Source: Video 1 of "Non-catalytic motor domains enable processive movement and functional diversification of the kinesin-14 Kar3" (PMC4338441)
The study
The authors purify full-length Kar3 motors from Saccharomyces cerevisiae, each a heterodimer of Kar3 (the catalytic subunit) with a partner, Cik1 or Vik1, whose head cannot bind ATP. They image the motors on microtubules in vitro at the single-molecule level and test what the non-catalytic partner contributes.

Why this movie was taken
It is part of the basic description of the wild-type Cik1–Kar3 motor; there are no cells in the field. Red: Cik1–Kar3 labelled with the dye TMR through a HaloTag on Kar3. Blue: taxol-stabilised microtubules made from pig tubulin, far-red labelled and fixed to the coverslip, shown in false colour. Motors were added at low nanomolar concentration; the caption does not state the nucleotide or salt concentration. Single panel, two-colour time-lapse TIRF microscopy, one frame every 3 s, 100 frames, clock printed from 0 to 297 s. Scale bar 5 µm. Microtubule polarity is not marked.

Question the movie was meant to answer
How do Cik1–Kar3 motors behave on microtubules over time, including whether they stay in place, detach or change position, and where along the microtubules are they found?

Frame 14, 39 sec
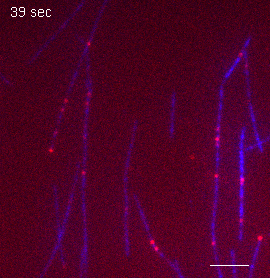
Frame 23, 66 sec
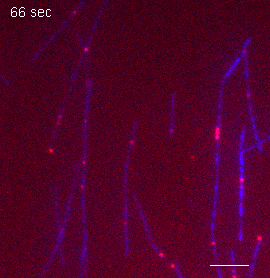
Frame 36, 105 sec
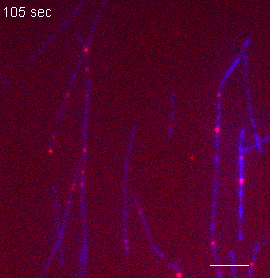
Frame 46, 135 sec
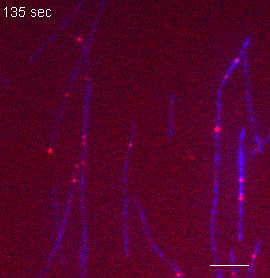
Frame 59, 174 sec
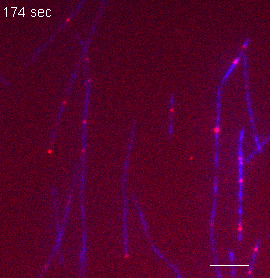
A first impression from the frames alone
A bright focus arrives on one track, parks about 70 s at the crossing and leaves on the other track just as another motor arrives. Seen: the focus walks in along one microtubule, stands at the crossing from about 50 s, then leaves from 117-120 s along the other lattice as a dimmer motor approaches on that lattice. A dim remnant briefly stays behind. Continuity at the crossing makes this the best-supported track change in the movie. Inference: the focus holds both lattices while parked, either through several motors or through a second binding site on the partner. The newcomer may have tipped a balance by joining or by displacing a bond. A motor that can bridge and then switch would matter for microtubule crosslinking.

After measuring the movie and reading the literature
A motor spot changes tracks at a crossing
In one event, a bright spot of yeast Cik1–Kar3 motors walked to a microtubule crossing, stood still for about a minute and then walked away along the other microtubule, just as a dimmer spot reached the crossing and soon vanished; whether the arrival mattered is untested.

The tests that would settle the cause (calibrated spot size, marked polarity, many crossings) cannot be run on these movies, so only the track change itself is claimed, from one event.

Cik1–Kar3 walks toward microtubule minus ends. Here a bright focus comes down one microtubule at about 80 nm/s, stops at an oblique crossing from 51 to 114 s with a scatter of 20-35 nm, then climbs the short arm of the other microtubule at about 72 nm/s and disappears near its end. Its brightness is similar before, during and after the stop (2130, 2162, 2296), although the brightest pixels are clipped and there is an unexplained dip just before the stop. Other spots move the same way along both microtubules, so the focus probably exchanged one minus end for another.

The newcomer is real, at a little under half the focus's amplitude. It reaches the crossing in the frame in which the focus starts to leave, although its last approach is a 10-pixel jump, so its continuity is not certain. The 'dim remnant' is best read as the newcomer: same brightness, seen for two frames, then lost. This argues against joining and rejects a swap.

Why the focus stopped is open. The authors measured complexes of one to four or more heterodimers, and a team holding both lattices would explain the halt. But no brightness unit could be set here, and another spot stands still for about 20 frames on plain lattice.

Why it left is also open. At this crossing one of two visits was followed by departure; the visitor at f25-27 did nothing. Chance alone gives such a match about 8-28% of the time. Across three crossings, including Vik1–Kar3, three departures came near an arrival, two did not and one was unclear; another focus stayed parked to the end. These were chosen by eye and do not make a rule.

The paper already states and plots that individual motors switch tracks in antiparallel overlaps. Kif15 pauses and switches at intersections, and dynein pauses and reverses in overlaps. Molodtsov et al. 2016, cited in a check, could not be read. What is left as new is the oblique geometry with a measured park for this motor; release on arrival is only a suggestion.

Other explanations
1. The newcomer triggers release. For: same-frame timing; 3 departures near an arrival across three crossings, chosen by eye. Against: a dim visitor beside the focus at f25-27 did not release it, so 1 of 2 visits was followed by departure; no intensity gain seen, so joining is unsupported; 2 departures elsewhere have no near arrival. Chance of coincidence within ±1 to ±2 frames is about 8-28%, before correcting for selection. About 20%.
2. Identity swap: the parked focus is lost and the newcomer walks off. Against: the departing spot keeps the focus's brightness and both are resolved together at f40-42. About 2%.
3. One heterodimer bridging with two heads or with its tail. Not excluded, because intensity is uncalibrated. About 25%.
4. Roadblock or lattice defect: the motor stops without binding both lattices, then steps across. For: the plain-lattice stop. Against: dim spots pass here; but how the microtubules are stacked is unknown. About 25%.
5. Drift, repeated frames or display artefact as the source of the motion. Rejected.
Rival 1 concerns release and can hold together with 3 or 4, which concern the stop.

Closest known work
Nearest opened: PMC4338441 (source; passages and figures): same motor, individual motors switching tracks in antiparallel overlaps. Differs: overlaps rather than an oblique crossing; no parking time; no arrival.
PMC3965211 (Kif15; passages opened): pass, switch, pause and dissociate scored at intersections, every fifth motor switching, a switch may include a pause. Same behaviour, different plus-end-directed tetramer.
PMC3762337 (dynein; passages opened): pauses and reversals in antiparallel overlaps, two motor domains on two microtubules. Different motor and geometry.
PMC10281266 (passages opened): cites Molodtsov et al. 2016 for Kar3 direction switching; that paper was not found in three searches and not read, and may contain crossing data for this motor.
Left as new: one oblique-crossing example with a measured park for Cik1–Kar3, and an untested coincidence with an arrival.

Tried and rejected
Identity swap (brightness and the resolved pair). Leftover fragment of the focus (remnant has the newcomer's brightness; focus shows no loss). Joining of the newcomer (no step up, within clipping). Parking as proof of two-lattice binding (similar stop on plain lattice). Arrival-triggered departure as a rule (3 near, 2 not, 1 unclear, chosen by eye). Brightness unit from the spot histogram (no clean peaks). A faint trace apparently passing along A in the kymograph was at noise in the profile check and is not used. Video 3 as a size test (no microtubule channel). A check failed on an import.

